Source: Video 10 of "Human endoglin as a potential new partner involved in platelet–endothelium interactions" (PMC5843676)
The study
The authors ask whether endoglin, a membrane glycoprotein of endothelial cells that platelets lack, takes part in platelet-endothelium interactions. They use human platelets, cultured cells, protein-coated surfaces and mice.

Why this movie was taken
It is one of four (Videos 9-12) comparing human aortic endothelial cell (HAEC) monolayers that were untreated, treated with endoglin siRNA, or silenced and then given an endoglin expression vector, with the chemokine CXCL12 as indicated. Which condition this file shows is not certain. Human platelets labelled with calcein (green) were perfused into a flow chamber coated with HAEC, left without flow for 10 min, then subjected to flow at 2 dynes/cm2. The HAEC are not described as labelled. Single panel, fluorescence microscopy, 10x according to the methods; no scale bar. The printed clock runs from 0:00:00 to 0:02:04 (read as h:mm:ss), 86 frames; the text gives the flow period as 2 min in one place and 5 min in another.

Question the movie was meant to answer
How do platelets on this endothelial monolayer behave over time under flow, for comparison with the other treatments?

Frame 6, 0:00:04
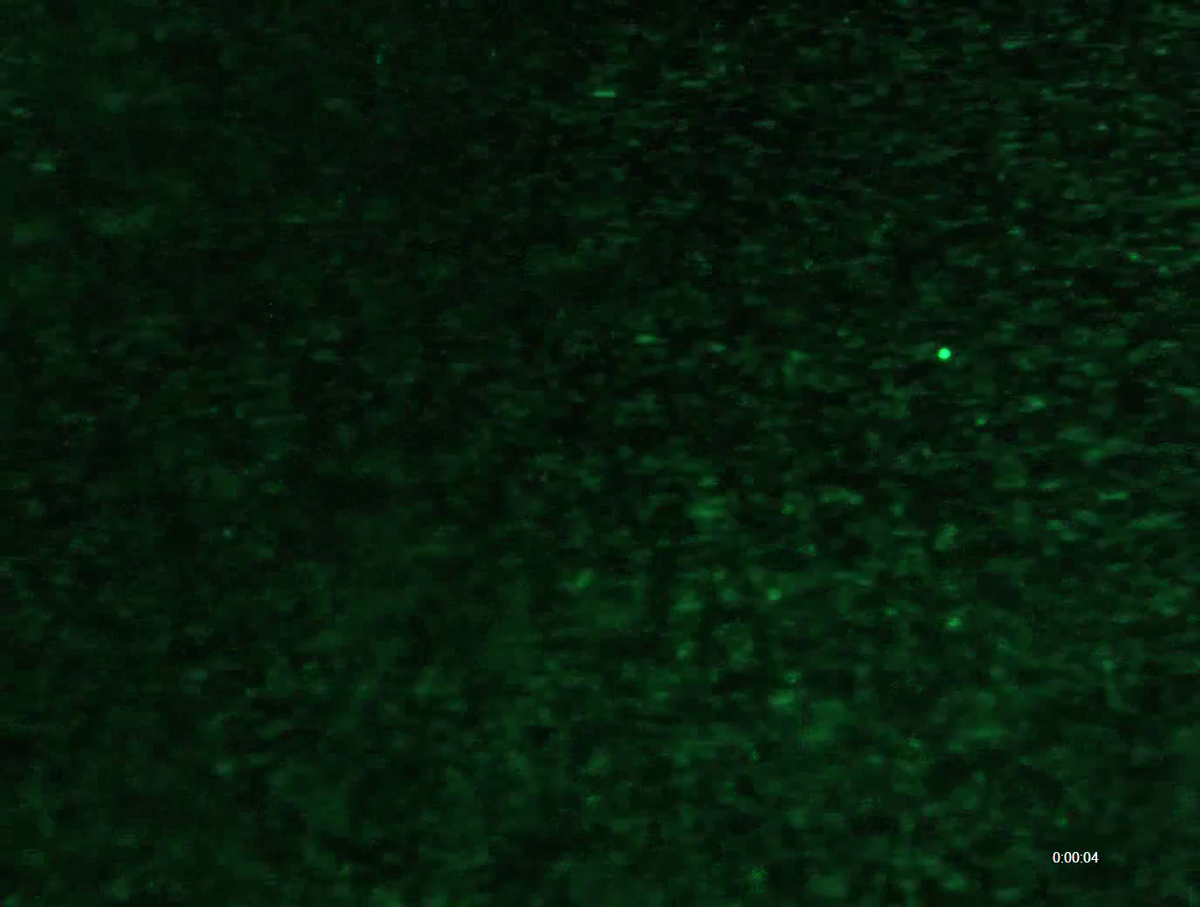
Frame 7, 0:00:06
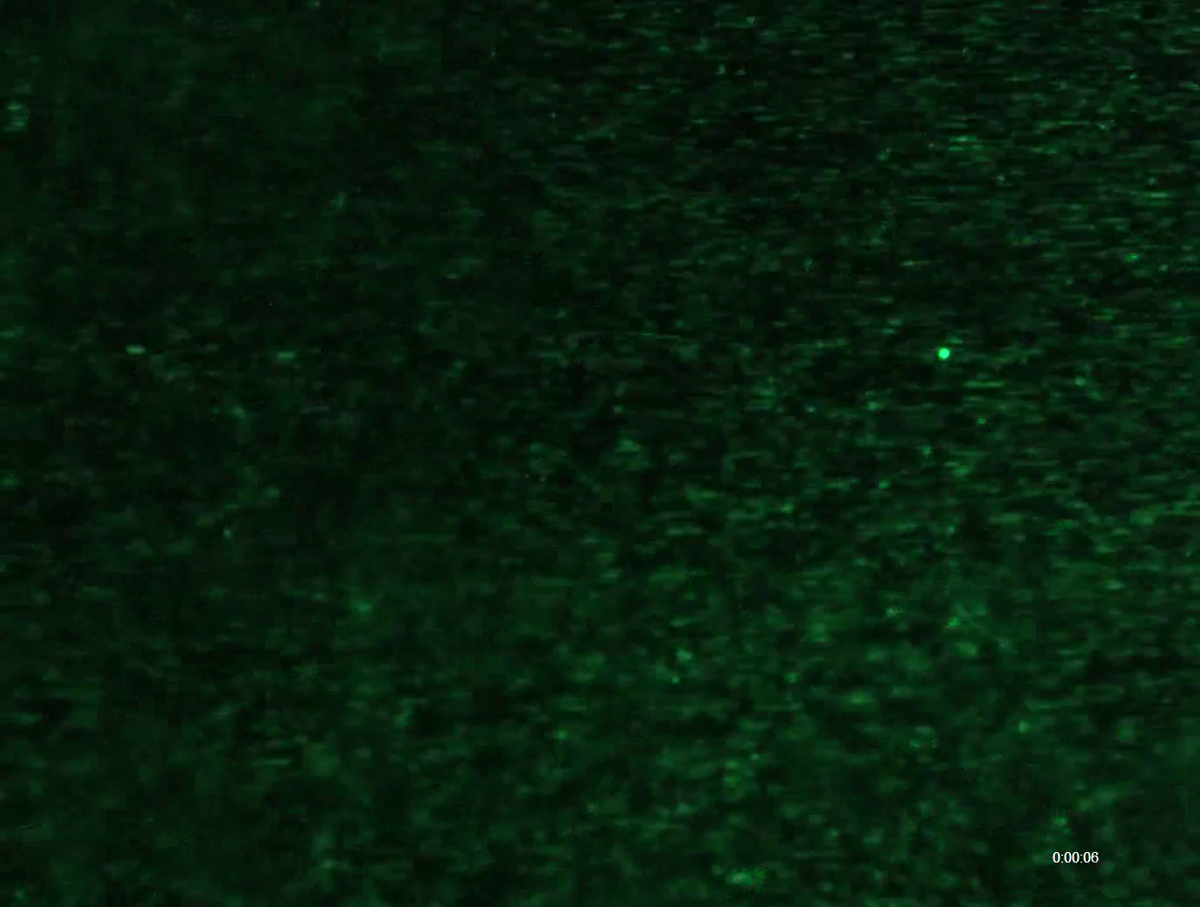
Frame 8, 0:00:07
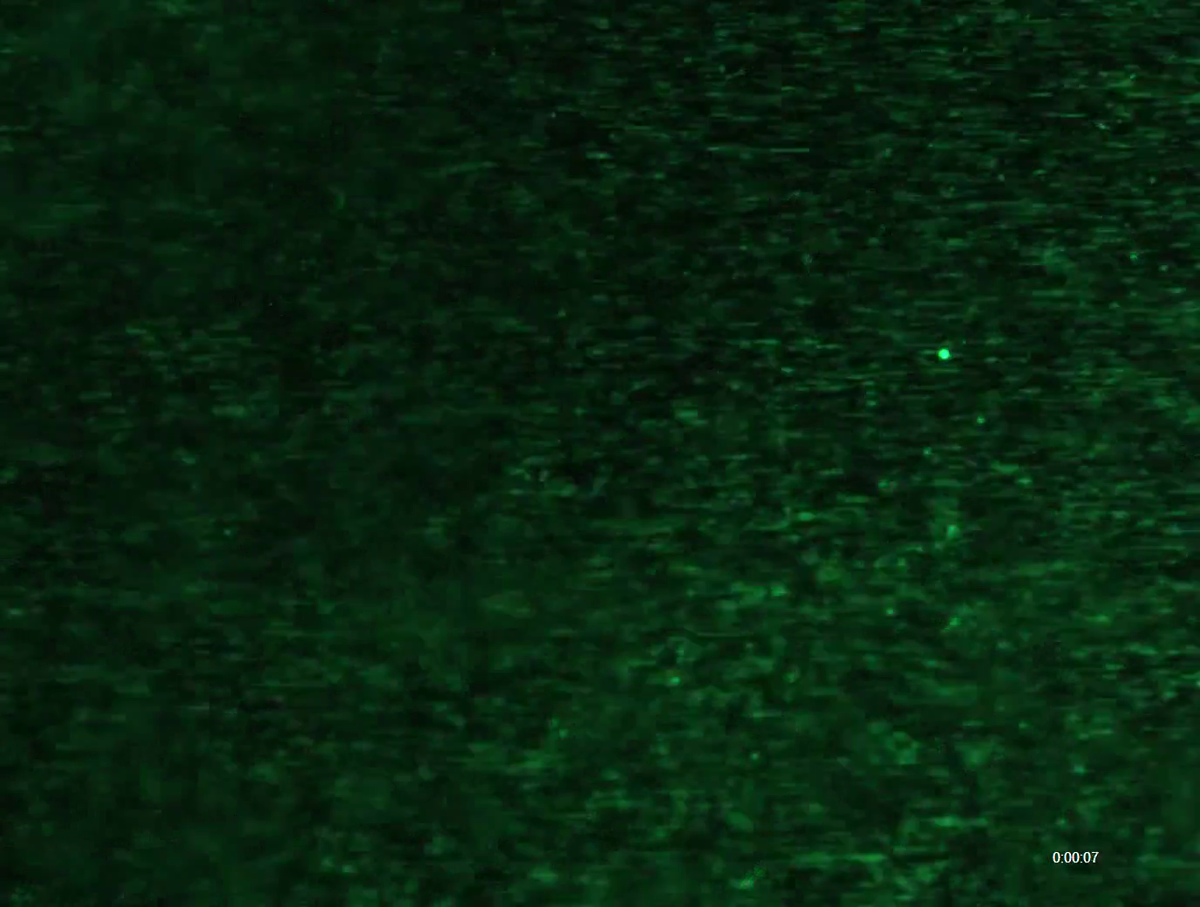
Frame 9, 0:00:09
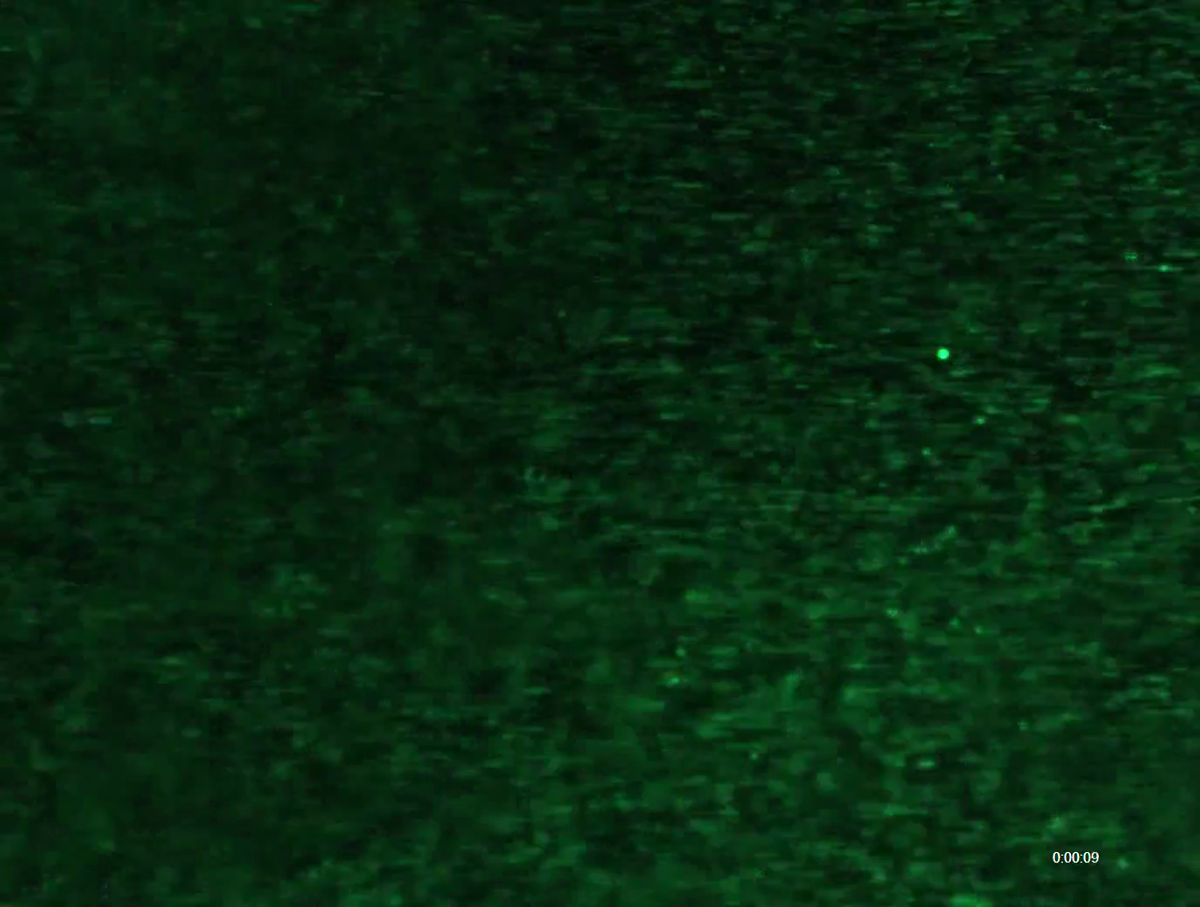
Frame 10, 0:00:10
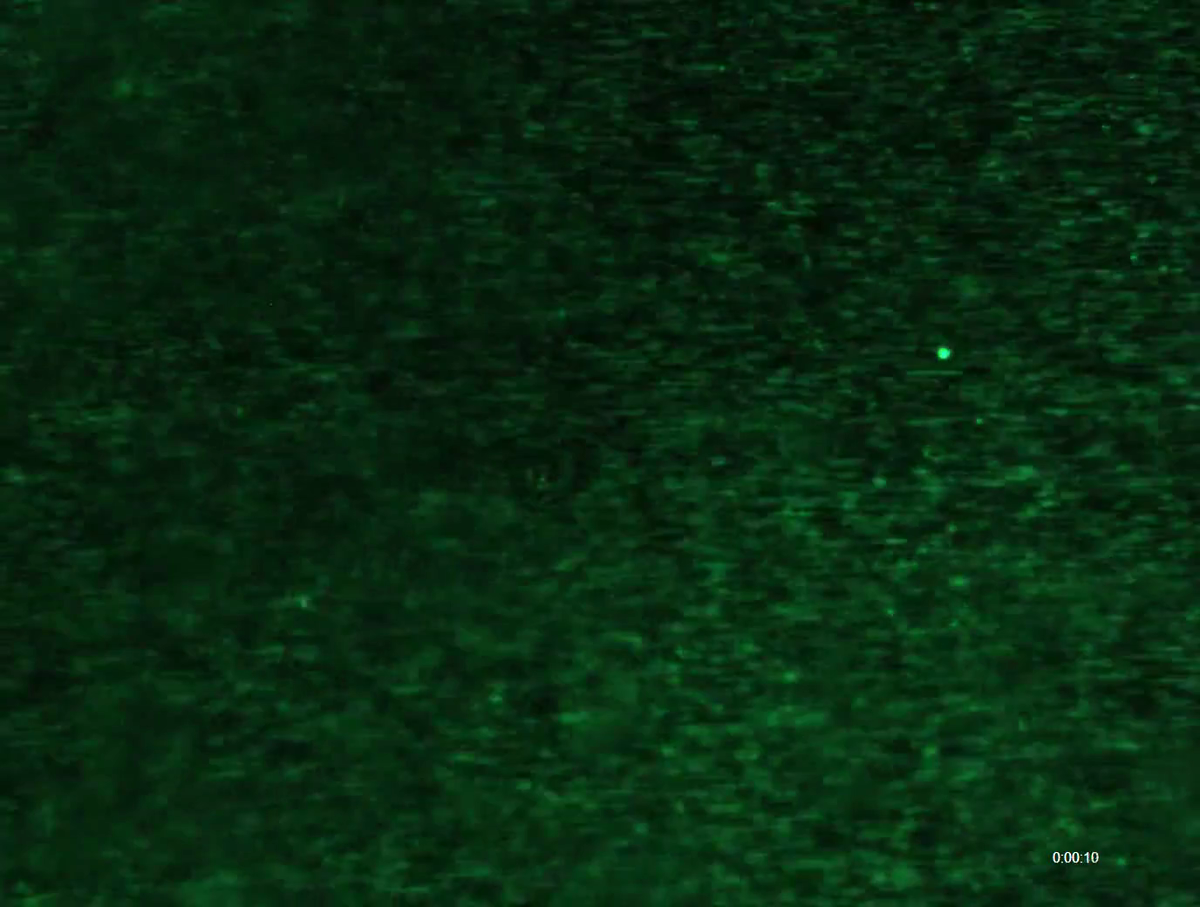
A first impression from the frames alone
A subset of bound platelets creeps in one common direction while most stay fixed. Seen, from the tracking in my notes: 16 of 124 long-held points shift clearly and all in the same direction, along the axis of the free-platelet streaks, while adjacent points hold. The row's far-end platelet and the brightest body are among the movers. The shared direction argues against random jitter, and the fixed neighbours argue against drift. Inference: the retained population may contain two adhesive states, firmly arrested and yielding. Counting attached platelets at an endpoint would merge them. If endoglin or CXCL12 changed bond strength more than bond number, the creeping fraction could be a more sensitive readout than the retained count.

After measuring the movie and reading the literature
A few bound platelets creep with presumed flow
In one movie of platelets stuck to an endothelial layer under flow, at least 8 of 95 followed points visibly slipped a few micrometres in one shared direction, at different moments, while neighbours stayed put; whether this depends on flow, bond strength or endoglin was not tested.

What could not be tested comes first: this movie has no stopped-flow control, no endothelial label and no blocker, and its 1.5-s interval hides the direction of free platelets. Cause is therefore inferred.

What is seen is that some platelets held on this endothelium are not fixed. In Video 10, aortic endothelium with CXCL12 by the supplement, 95 points were followed. Sixteen moved more than 2 px left, 2 right, 5 up and 2 down. Removing the common half-pixel shift leaves 9 left and 2 right, and at 1.5 px the excess (15 to 6) is only borderline, p=0.08. Looking at each trace, 8 of the 16 are clear creeps, one is a neighbour sliding into a fixed point, and 7 are small or ambiguous; neither rightward trace is convincing. Synthetic immobile spots never exceeded 1.5 px, and all creeping ones were recovered.

The clear movers do not look like drift: shift does not depend on position, neighbours are independent, and timing is scattered. One point leaves a fixed partner near frame 60 and slides 18 px; a pair splits at frames 62-63, one member jumping 25 px, stopping and creeping again.

Repetition is weaker than raw numbers suggest. Leftward shifts outnumber rightward in all three other HAEC movies, but after removing the common shift none is significant alone (1/0, 4/2 and 5/1 of 16, 22 and 30), and Video 9 has more upward points than leftward. Video 8 shows a small down-flow excess at 0.75 px only, and Video 5 none.

The legend's left-to-right flow conflicts with leftward motion on screen in Videos 5 and 8. I infer, but cannot show, that left is downstream in Video 10. Weak attachment yielding to shear is then the likeliest cause; movement of the endothelial cells could explain many small shifts.

Two adhesive states cannot be judged. The distribution has one peak and a long tail, and whether one or two Gaussians fit better depends on how outliers are treated.

The paper plots only endpoint adhesion (Fig 3c; also). Separating stable from translocating platelets is established on VWF (PMC8789097), and rolling then stable binding on lymphatic endothelium (PMC4990172). What remains new is modest: at least 8 of 95 retained points slipping slowly in one movie on CXCL12-treated aortic endothelium.

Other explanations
1. Movement or strain of the unlabelled endothelial cells (about 20%). For: a common shift of 0.4-1.2 px in all four HAEC movies, mostly early in Video 12. Against: independent neighbours (rho 0.05), and slips of 10-25 px within seconds to tens of seconds. It may explain many of the 2-px shifts.
2. Stage drift, rotation or distortion: likely for part of the common 0.5 px, about 3% for the 8 clear movers. Against: asynchronous timing, no position dependence. No fixed fiducial was available.
3. Tracking or codec noise, merging doublets, focus change (about 7% for the clear movers; higher for the 7 ambiguous ones). Cross-axis shifts have 5 up and 2 down beyond 2 px, so scatter well above the synthetic 0.11 px is present. Video 9 has more upward (4) than leftward (3) points beyond 1.5 px.
4. Two discrete adhesive states: a subset of the best reading, neither supported nor excluded (about 15%).
5. Active platelet migration (about 2%): against, abrupt slips in one direction.
6. Upstream movement, if the legend's direction held for this file (about 3%): against, the leftward jump of a released platelet followed by re-arrest and leftward flow on screen in Videos 5 and 8.

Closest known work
PMC8789097 (passages opened), the nearest: tracks single platelets on VWF at 1500 s-1 and separates translocating from stably adherent (0.63 stable at first visit; mean translocation 5.07 um; about 4 um/s). Same: mixed moving and fixed platelets, scored as fraction and distance. Differs: purified VWF, high shear, whole blood, no endothelium.
PMC4990172 (passages opened): platelets on lymphatic endothelium at 50 s-1 roll and then bind stably in around 75% of events; Src/Syk inhibitors lower stability, Integrilin does not. Same: endothelial monolayer at low shear. Differs: capture from flow, dwell time rather than slow displacement.
PMC5843676 (source, opened): endpoint count.
PMC6363663 (abstract opening only): endoglin adhesion review.
Left as new: only that points retained after 10 min static contact on CXCL12-treated HAEC include at least 8/95 slow, asynchronous slippers.

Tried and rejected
Wrong-start centroid list for the bright body, redone. Whole-field phase correlation includes the static clock, not used. Early-frame phase correlation uninformative. Flow direction in HAEC movies by cross-correlation and spot links inconclusive; a check gave no output. A check stopped at an index error after the main movie. My earlier claim that one Gaussian beats two is withdrawn because it depends on clipping. My earlier suspicion that the -17.9 px track is a swap is withdrawn. The claim of repetition in the other HAEC movies is narrowed because raw sign tests cannot separate creep from common shift. Mixture fits there (16-30 points) not interpreted. Comparison between treatments underpowered.

